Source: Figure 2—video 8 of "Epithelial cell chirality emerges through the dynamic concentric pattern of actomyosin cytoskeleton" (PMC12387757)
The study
The authors culture isolated human Caco-2 cells (colorectal carcinoma line) sparsely on collagen-coated glass, film the nucleus, cytoplasm and cytoskeleton, and test which cytoskeletal components matter for their behaviour using inhibitors, siRNA and a physical model.

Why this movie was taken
It belongs to a series in which cells are filmed with different cytoskeletal drugs. This cell was treated with blebbistatin, a Myosin II inhibitor (1 µM in the figure), added about 40 min before imaging. Left: DIC. Right: Lifeact-RFP (red), reporting F-actin, a maximum projection of 7 confocal slices 0.5 µm apart. The dumbbell-shaped line (red on DIC, yellow on fluorescence) joins two tracked landmarks in the nucleus (nucleoli, per the methods), so its angle gives nuclear orientation. Images every 15 min; printed clock 0 to 600 min. Whether 0 min is the start of imaging or 5 h later, as in the drug measurements, is not stated. Scale bar 20 µm.

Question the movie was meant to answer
With Myosin II inhibited, how do the nucleus and cytoplasm move, if at all, and how is F-actin arranged over time?

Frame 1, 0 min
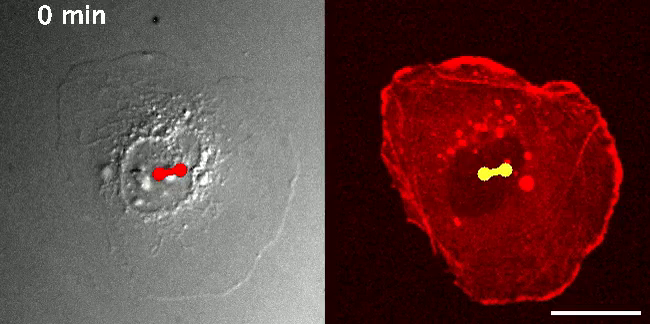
This is a single Caco-2 epithelial cell spread on collagen, with no neighbours to pull on it or cue its direction. Its nucleus sits in organelle-rich cytoplasm, surrounded by a thin, nearly organelle-free lamella. In such cells, actin polymerises at the edge and pushes the membrane outward, while Myosin II bundles and contracts filaments into arcs and stress fibres and helps drive actin inward. If that machinery has a handed bias, it could turn the cell's contents in a consistent direction. Blebbistatin weakens the motor step, so the experiment asks whether movement of nucleus and cytoplasm needs Myosin II contraction; 1 µM lies within the drug's reported half-inhibition range for Myosin II, 0.5–5 µM (PMC4886532), so inhibition is probably partial.

The cell is well spread, roughly 50 µm across. Lifeact is concentrated along the margin, most thickly in a bulging, probably lamellipodial, stretch, so actin assembly there appears to persist. Inside, F-actin is mostly diffuse, with a few thin bundles behind the bulge and along the flanks. Thick central stress fibres are absent, but that is not by itself a drug effect: an untreated cell from the same study also lacks them, although it forms denser parallel bundles along its flanks. Lifeact is low over the nucleus; the bright spots beside it may be actin-coated vesicles or probe aggregates. The nucleolar axis now lies nearly horizontal, the reference for any later rotation.

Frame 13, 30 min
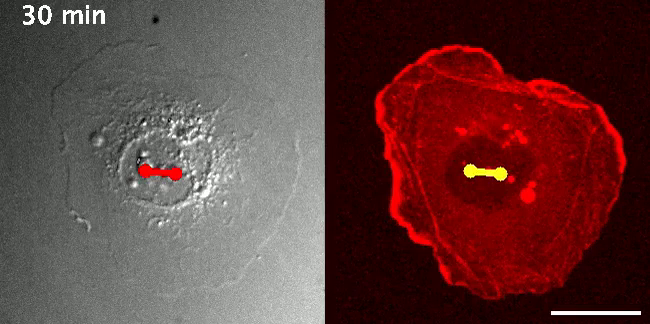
The nucleus and surrounding cytoplasm have begun turning together, clockwise as displayed. The marked nucleolar axis swings by about 17°, faster in the first step than in the second. The nuclear contents and the granules around them turn rather more, about 25°, and a vesicle flanking the nucleus and the large Lifeact-positive body on its opposite side shift in the same sense. The cell outline does not turn with them, so this is internal rotation rather than whole-cell spinning. The marked points also move apart, so some tilt or nucleolar movement could contribute to the angle, but the matching organelle motion supports real rotation. Half an hour cannot show whether it persists.

Protrusion continues too: actin assembly probably drives the broad new lamella along one flank, leaving a straight bundle behind that roughly marks the former margin. Similar bundles cross behind the advancing lobe. Residual Myosin II may still align or tension these filaments, but thick central stress fibres remain absent, so rotation is occurring without a conspicuous stress-fibre array.

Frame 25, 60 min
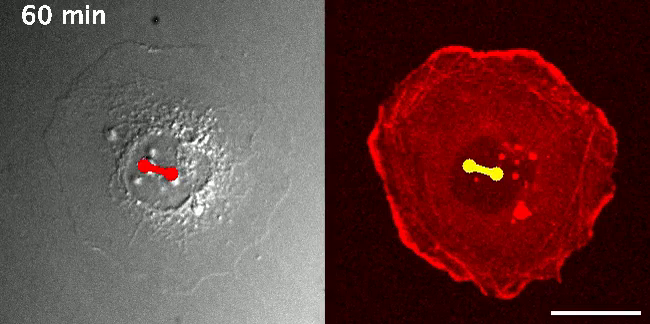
The nucleus and perinuclear cytoplasm keep turning clockwise as displayed, so the rotation has now lasted an hour with Myosin II inhibited. The nucleolar axis gains about 10° more, somewhat slower than before, and the marked points lie slightly closer together, so tilt may still affect the angle. The granules around the nucleus turn by nearly as much, so most of this cytoplasm travels with the nucleus. The large Lifeact-positive body goes farther, by about 20°, while the vesicle opposite turns less and also moves inward; these two large bodies therefore depart from the shared rotation, through local flow or their own transport.

At the margin, actin-driven protrusion fills the notch between the two lobes, making the cell rounder, while its far lower flank pulls in slightly. The long straight bundles behind the lobe and along one flank disperse. Fine, short bundles now lie near the edge, mostly along it. The actin network is evidently still remodelling, perhaps with residual Myosin II activity, yet turning continues without thick central stress fibres.

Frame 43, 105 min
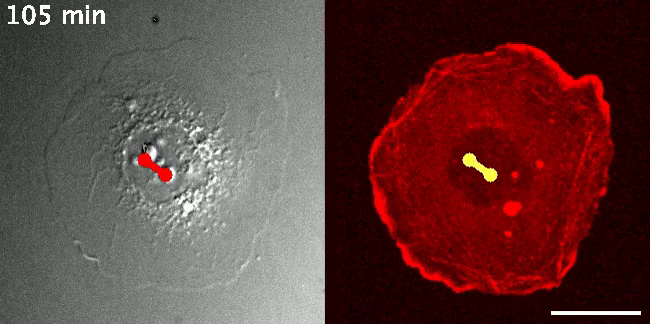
The nucleus and surrounding cytoplasm keep turning clockwise as displayed, and the nucleus picks up in the last step. The nucleolar axis gains about 19°, bringing its total to roughly 47°, with little change in spacing. The granule-rich cytoplasm turns by about the same amount, in the mid-twenties by its granules and the nuclear contents alike, so the nucleus and its surroundings rotate as one mass and tilt alone cannot explain it. Individual bodies still differ: the vesicle opposite the large Lifeact-positive body travels about 30° around the nucleus, while the body itself moves only about 10°. These probably add transport or local slip to the common rotation.

Actin assembly probably drives the protrusion that fills the notched lower margin and then, in the last step, pushes out a small Lifeact-rich lobe on the upper flank. Straight bundles run just inside several flanks, so the earlier dispersal was not a lasting loss of bundles. They form chords near the margin rather than a radial array, and thick central stress fibres remain absent. Whether residual Myosin II aligns them is unresolved.

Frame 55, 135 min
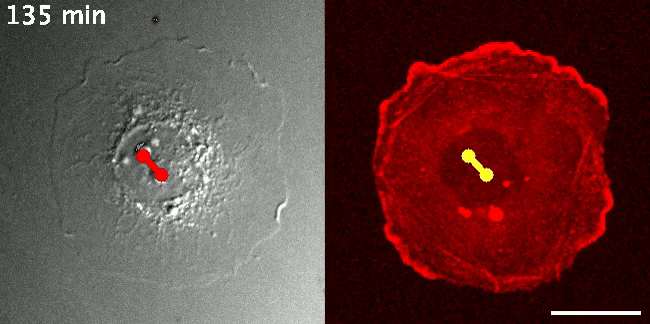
The nucleus keeps turning clockwise as displayed: its nucleolar axis gains about 10°, less in the first step than in the second, with nearly constant spacing. The granules around it turn by a similar 8°, so nucleus and nearby cytoplasm still move together. The large Lifeact-positive body barely advances at first and elongates; then it moves on by about 3 µm and a second body appears farther round in the same direction, with a matching DIC granule. The large body shrinks by roughly a quarter as its neighbour appears, and the two together match its former size, so it has probably split. The vesicle opposite now moves mainly inward, with little turning.

The margin first smooths as the small upper lobe disappears, then breaks into several short, Lifeact-rich lobes, suggesting that actin assembly has become locally patchy. The lamella advances past the chord-like bundle on the upper flank, leaving it farther inside, while a thin straight bundle now runs beneath the top edge. Bundles thus keep forming or reorganising near the margin, without an evident radial array or thick central stress fibres.

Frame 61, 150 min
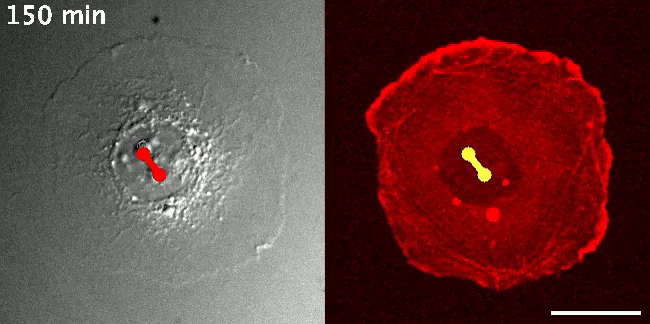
The nucleus and its surrounding granules turn only slightly, by about 4° clockwise as displayed, while the marked nucleolar axis gains about 6°, much as in the previous step. The cytoplasm still moves unevenly. The smaller of the two Lifeact-positive bodies rounds up, travels about 15° around the nucleus in the same direction and draws inward, while its larger neighbour barely advances. This gap widening fits local flow or independent vesicle movement, which one step cannot separate.

The clearest change is at the margin. On the upper flank, the patchy short lobes give way to one broad lamella with a continuous, thick Lifeact rim, so actin assembly there has probably become coordinated along the edge. The chord-like bundles behind it shorten and fade while staying nearly in place, as if the edge advanced and left them to disassemble. Fine curved bundles line the lower margin. Protrusion and slow rotation thus continue under blebbistatin, without thick central stress fibres.

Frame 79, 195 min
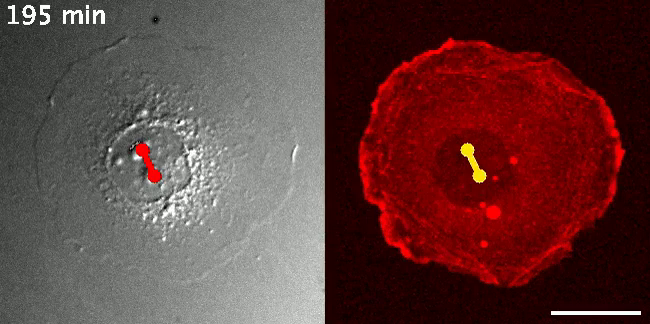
The rotation of the cell's contents has nearly stopped. The granules around the nucleus show no net turning, and nucleoli visible beside the marked line keep almost the same place within the nuclear outline. The marked axis nevertheless swings about 13° farther clockwise, in steps shrinking from roughly 6° to 2°. Because its ends do not sit squarely on the nucleoli, much of that late swing may reflect tracking, tilt or local nucleolar movement rather than turning of the whole nucleus. The large Lifeact-positive body also stays almost still, while smaller bodies appear and vanish between images, making their identities and speeds uncertain.

At the margin, actin assembly probably drives the advance of about 4 µm that fills the notch on the left flank, and later a thick Lifeact-rich lobe below it. The right flank also extends, while the adjoining lower-right margin draws in and the coordinated upper rim thins. Long bundles now gather along the upper-right and lower margins, perhaps aligned by residual Myosin II or by edge tension. One straight bundle beneath the top edge persists throughout, so not all chords are disassembling. Thick central stress fibres remain absent.

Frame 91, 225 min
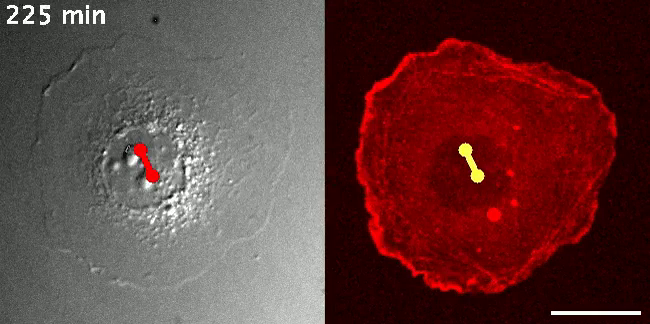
The nucleus is not turning during this half hour, and the marked nucleolar axis, which had kept creeping, now holds as well, at the same angle and spacing, roughly 75° clockwise from the start. The granules around the nucleus also show no net turning, so nucleus and cytoplasm have stopped together; the marked points only shift sideways by about half a micrometre. The large Lifeact-positive body barely moves. Smaller bodies change position, but I can't match them reliably enough to infer flow.

The margin stays active, so edge actin assembly alone does not keep the nucleus turning here. Whether the drive has weakened or resistance has risen is unresolved. The notched lower-left edge first fills out behind a straight, thick Lifeact-rich rim, then becomes ruffled as protrusion turns patchy. A thin bundle at the lower margin is left farther inside as the edge passes it. The lower-right flank meanwhile pulls in, with long bundles behind it, perhaps reflecting residual Myosin II tension or weakened adhesion. Thick central stress fibres remain absent.

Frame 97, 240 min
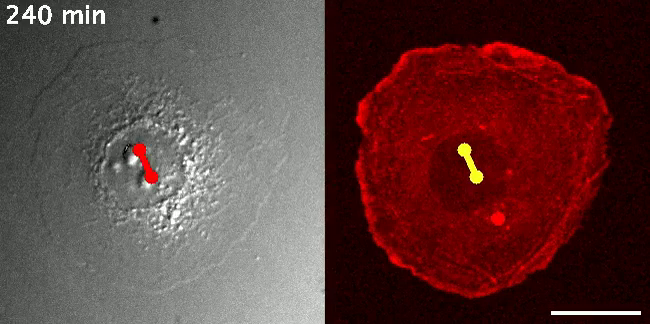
The nucleus stays paused for another step: its nucleolar axis changes by no more than about 1°, with nearly the same spacing. The large Lifeact-positive body moves just over 1 µm, but away from the nucleus rather than around it. Local cytoplasmic movement therefore continues without net turning of the nucleus. Several smaller bodies fade while a short streak appears beside the nucleus, but a possible focus shift prevents reading these as flow.

Edge actin assembly has meanwhile shifted around the cell. A thick Lifeact-rich lobe fills the concave upper-right flank, advancing roughly 3 µm, as the neighbouring upper peak flattens and the ruffled lower-left margin smooths. The bundles behind the new lobe become sparser and fragmented, probably remodelled as the edge moves past them. The right flank draws in slightly, with long bundles still running along its lower part, so tension or weak adhesion remains plausible there. This strengthens the view that vigorous protrusion alone does not turn the nucleus.

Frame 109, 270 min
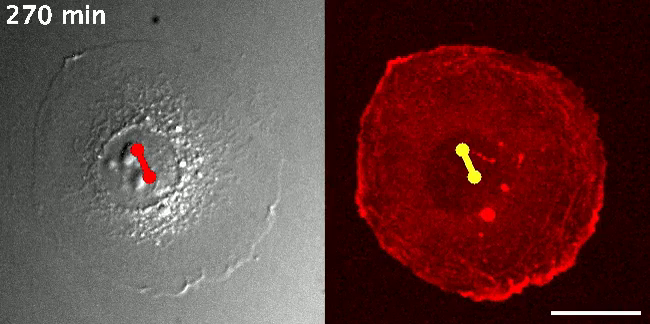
The nucleus stays paused, its nucleolar axis turning no more than about 1° with little change in spacing, so it has held roughly the same orientation for about 75 minutes. The surrounding cytoplasm is not frozen: the large Lifeact-positive body moves about 2 µm, mostly back toward the nucleus, with only about 4° of clockwise progress around it. That is too little to call renewed circulation. Smaller bodies and a beaded streak appear near the nucleus, but I can't trace them between images.

The margin rounds up into a nearly circular outline. On the lower-right flank, which had been drawn in, a thick Lifeact-rich lobe forms at its lower end, then the bright rim extends up the side as the flank advances 3–4 µm. Edge actin assembly has probably shifted here, so any tension or weak adhesion was reversible. The long bundles there thin and end up farther inside, while the projecting upper-right corner is lost. Fine bundles now follow the rounded margin, still without thick central stress fibres.

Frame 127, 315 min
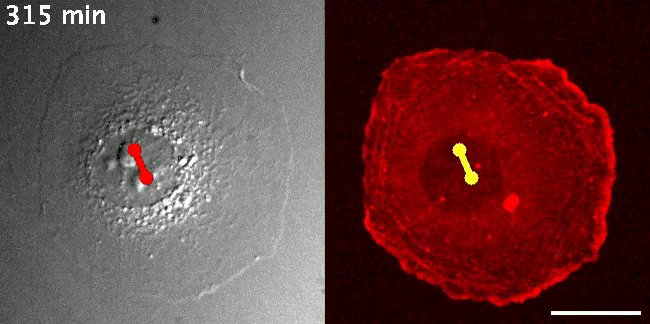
The nucleus stays paused, its nucleolar axis changing by no more than about 1°, so it has held its orientation for roughly two hours. The cytoplasm beside it remains mobile: the large Lifeact-positive body, if the same one throughout, moves about 3 µm anticlockwise, slips back, then advances about 5 µm anticlockwise, ending about 25° behind its start. This back-and-forth, against the earlier rotational sense, looks more like independent vesicle movement, perhaps on microtubules, than a reversed circulation. The DIC granules show no clear collective turning.

The margin loses its circular outline and becomes angular. Edge actin assembly probably drives the right-flank advance, and late on a thick Lifeact-rich rim runs up that side and forms a separate lobe above it, while the left margin pulls in slightly. The lower-right bundles disperse, but parallel bundles gather along the left, upper-right and lower-left edges. This peripheral array, perhaps aligned by residual Myosin II, accompanies no nuclear turning, and thick central stress fibres remain absent.

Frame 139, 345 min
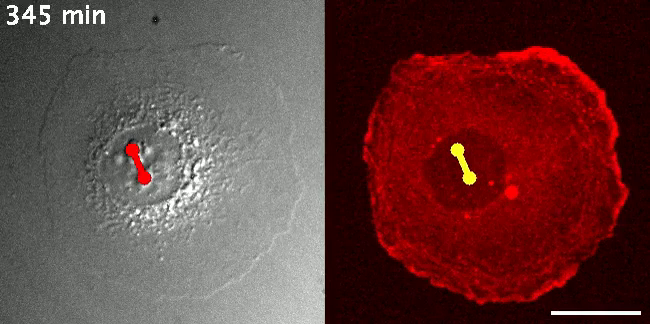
The nucleus stays paused: its nucleolar axis keeps the same angle and spacing, so it has held its orientation for about two and a half hours. It only shifts sideways by about half a micrometre. The large Lifeact-positive body rounds up and moves about 2 µm farther anticlockwise, mostly in the first step, while the perinuclear granules show no clear collective turning. This still looks more like local vesicle movement than reversed circulation.

At the upper-right margin, the separate lobe and the right flank merge as the notch between them fills behind a continuous, thick Lifeact rim. Assembly then appears to concentrate at the top of this lamella, while the rim down the right flank thins, leaving a small projection below it. Behind the advancing edge, the upper-right parallel bundles break into short fragments and puncta. Bundles there are therefore short-lived, perhaps because new dendritic actin displaces them or because inhibited Myosin II stabilises them poorly. Actin turnover remains brisk without producing nuclear rotation.

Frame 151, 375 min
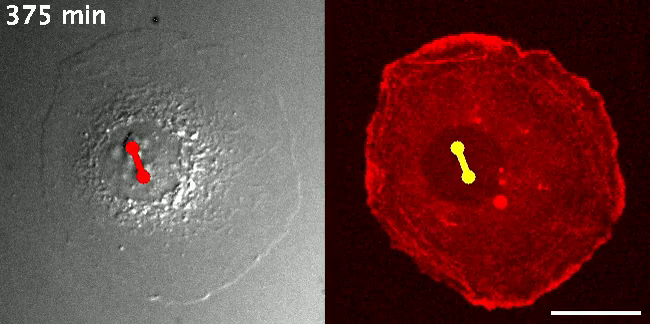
The nucleus remains essentially paused, its marked axis having held for three hours. In the first step that axis tips clockwise by 2–3°, close to the limit of tracking, then holds. The large Lifeact-positive body moves clockwise around the nucleus by about 15° (3–4 µm) in that same step, then stays put relative to it. That could be a brief local flow tugging weakly on the nucleus, but the body has already moved both ways and the granules show no clear collective turning, so independent vesicle transport remains likelier.

Edge actin assembly shifts from the upper-right margin to the top. The thick upper-right rim thins and draws in slightly, while a Lifeact-rich lamella bulges 4–5 µm outward over the top. It leaves a sharp, straight bundle spanning its base, probably marking the former edge. The lower-left flank straightens and pulls in with bundles alongside, consistent with residual Myosin II tension. Thick central stress fibres remain absent.

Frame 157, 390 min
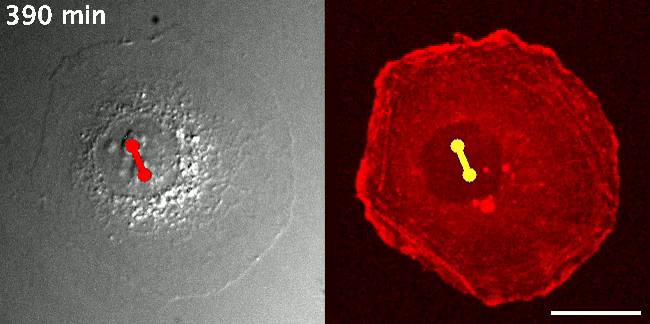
The nucleus remains paused while cytoplasm beside it keeps moving. Its nucleolar axis tips back anticlockwise by about 2°, roughly cancelling the previous clockwise tip, so that tip was probably tracking error or a slight wobble rather than renewed rotation. The large Lifeact-positive body nevertheless advances another 3 µm, about 15° clockwise around the nucleus. Two such moves in three steps make local clockwise flow somewhat more plausible, but the smaller bodies can't be matched and the nucleus does not follow; independent transport remains possible.

The top lamella draws back about 2 µm and its thick rim becomes ragged, while the straight bundle across its base disappears. That bundle was therefore dismantled or remodelled within 15 minutes. Actin assembly probably drives the new lobe filling the adjacent notch and the 1–2 µm advance of the left flank. There, sharp parallel bundles now run just inside a straighter edge, perhaps aligned by residual Myosin II. Thick central stress fibres remain absent.

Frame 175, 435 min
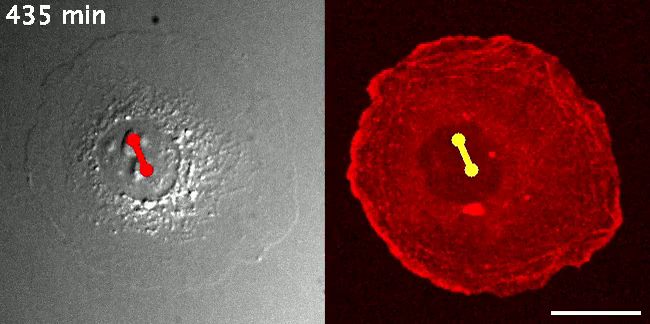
The nucleus stays paused, its marked axis having held for about four hours. The axis keeps within about 2°, although the marked points shift together by about 1 µm, so the nucleus can move without turning. The large Lifeact-positive body travels about 20° clockwise around it (4 µm) in the first step, creeps on, then slips back by up to 10°. Its clockwise run has thus covered about 50° since 345 min. Local clockwise flow becomes more credible, with weak coupling to the nucleus, but one reversing body and no clear collective granule movement still permit independent transport.

The margin rounds up again. Actin assembly probably drives the thick upper-left rim that erases the corner there, then the advance of the straight lower-left edge by 2–3 µm. The left bundles are left inside and break into speckles. Later the top rim thins over newly gathered parallel bundles, while the lower-right flank draws in beside long bundles, consistent with residual Myosin II tension. Peripheral bundling and protrusion therefore keep relocating without restarting nuclear rotation.

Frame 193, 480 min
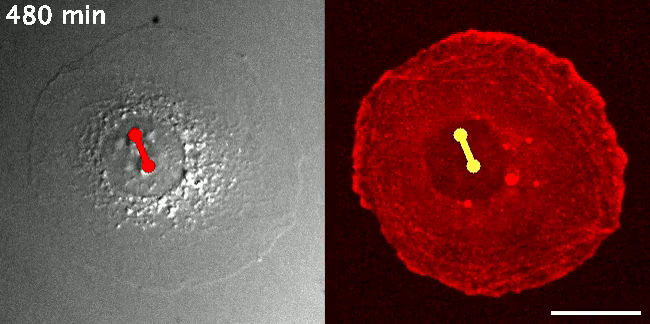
The nucleus stays paused: its nucleolar axis wavers by 2–3° without net change and the nucleus only drifts slightly. The cytoplasm beside it is more mobile. The large Lifeact-positive body rounds up and travels anticlockwise around the nucleus at every step, about 6 µm first and then 3 µm per step. If it is the same body, it has covered about 50°, cancelling its clockwise run since 345 min. A smaller body below the nucleus also appears to move anticlockwise, but I see no clear collective granule turning. The clockwise flow I had called more credible now looks doubtful; bidirectional vesicle transport, perhaps on microtubules, or fluctuating local flow fits better.

Actin assembly probably fills the lower-right indentation and rounds out the upper-left shoulder. The upper-right edge first forms an angular projection, then a smoother, thicker rim, while the bundles behind it break into speckles. A thin straight bundle now spans the upper-left lamella, and long bundles still follow the lower-right flank. Thick central stress fibres remain absent, and this remodelling still does not restart nuclear turning.

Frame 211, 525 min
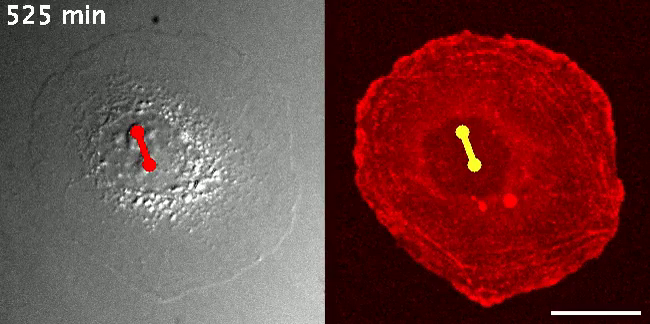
The nucleus scarcely turns: its nucleolar axis tips clockwise by about 3°, which is no larger than its recent wavering. The large Lifeact-positive body reverses again, moving about 3 µm and 15° clockwise around the nucleus in the first step, then hardly circling and mostly drifting outward. Meanwhile a smaller body below the nucleus, if the same one, creeps about 3 µm anticlockwise, so the two converge. Opposed motion so close together argues against one shared circulation and favours independent vesicle transport or local flow. The granule zone stretches diagonally across the nucleus without clear collective turning, though focus may have shifted.

The margin becomes angular at its lower end. The lower-left flank straightens and pulls in by 2–3 µm beside long bundles, leaving a pointed corner where the lower edge has advanced about 2 µm. Residual Myosin II tension between adhesions could produce such straight edges. The lower-right edge retracts along a thick bundle, then refills, probably by actin assembly, while parallel bundles gather along the top and upper right. Thick central stress fibres remain absent.

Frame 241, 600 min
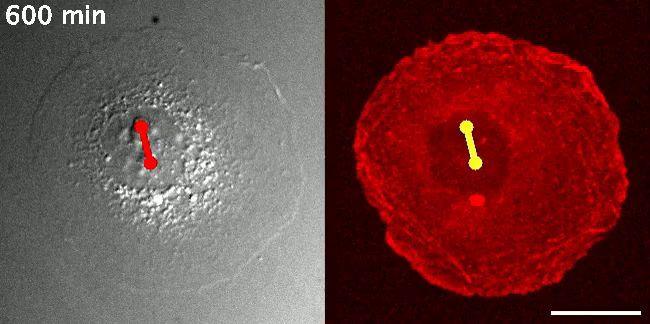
The nucleus shows at most a slow clockwise creep: its marked axis gains about 6°, mostly 1–2° per step, far below its starting pace. Much of this comes from the upper marked point moving about 1 µm as the spacing widens, and the rest of the nuclear contents turn by only 0–3°, so tilt or nucleolar movement may account for much of it. Because the drift is directional, the small clockwise tip just before it may have been its beginning. The large Lifeact-positive body slips anticlockwise, returns, then moves about 6 µm clockwise in the last step without pulling the nucleus along, still suggesting independent transport or local flow.

The pointed lower corner blunts, reforms, then is lost as the lower-left edge advances, probably by actin assembly. The straight bundle behind it persists in part, perhaps anchored by adhesions. Thus, with Myosin II partially inhibited, this cell turned nearly 90° overall, mostly early, without thick central stress fibres; residual Myosin II could still contribute.

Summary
This isolated Caco-2 cell separates internal turning from activity at its edge. Actin probably assembles at the margin to drive protrusion, while Myosin II normally bundles and tensions filaments.

From 0 to about 150 min, with Myosin II inhibited, the nucleus turned roughly 65–70° clockwise as displayed, fastest in the first half hour. The granule-rich cytoplasm turned with it at nearly the same angular speed, moving from above the nucleus to its right and lower side; a few large bodies departed from this shared motion.

Between about 135 and 165 min nucleus and granules stopped together. The marked axis kept swinging until about 195 min, probably in part through tracking, tilt or nucleolar movement, and reached about 75°. From then to 600 min it gained only about 10°, mostly at the end; nuclear structures suggest perhaps 20°, with wobble. The large Lifeact-positive body wandered both ways.

Throughout, lobes, smooth rims and short-lived peripheral bundles relocated around the margin. The cell spread steadily, by about a quarter in area, and became rounder, without thick central stress fibres.

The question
The movie shows that nucleus and cytoplasm do move, but slowly and briefly. Organelles shift in the same sense as the nucleolar axis between 0 and 135 min, so simple tilt cannot explain it; the 270 and 390 min frames show the long pause. F-actin stays rich at the margin, with diffuse internal signal and changing bundles lying mostly along or as chords inside the edge, and no radial array.

Comparison helps. The untreated cell in the same study (Video 1) turns about 590° in 420 min, roughly 84° per hour and without a stop like this; here the rate is under 30° per hour, then almost nothing. The cell treated with siRNA for Myosins IIA and IIB (Figure 2—video 9) keeps its nucleoli within about 10° over 420 min, with few internal bundles. This fits a need for Myosin II in sustained rotation, with partial inhibition leaving some here. Each condition is one cell, there is no pre-drug record, and speed may vary between cells. The untreated cell also lacks thick central stress fibres, so their absence neither marks the drug nor explains the slowing.

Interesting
First, turning stops while edge remodelling continues. The drive may have faded, or nucleus and cytoplasm may have become anchored together. I am confident of the uncoupling from the edge, not its cause. Tracking mitochondria and nucleus in many cells across blebbistatin doses, with washout, would test whether contractility sets the duration of turning.

Second, the marked points move apart from about 5 to 8 µm, but they do not sit exactly on the nucleoli, and nuclear area grows only about 20–25%, enough for roughly a tenth in length. Nuclear flattening therefore cannot explain most of the widening; tracking, tilt or nucleolar movement must contribute. Three-dimensional imaging of labelled chromatin and nucleoli would separate them.

Third, the dozen or so small Lifeact-positive bodies near the nucleus at 0 min fall by about half within 45 min, while Lifeact elsewhere does not dim, so bleaching is an unlikely cause; only one or two remain by 600 min. The large body appears to split near 135 min and later moves both ways. They could be actin-coated endosomes or probe aggregates; focus may contribute to the loss. Endosomal markers, fixed-cell phalloidin and nocodazole would test this.

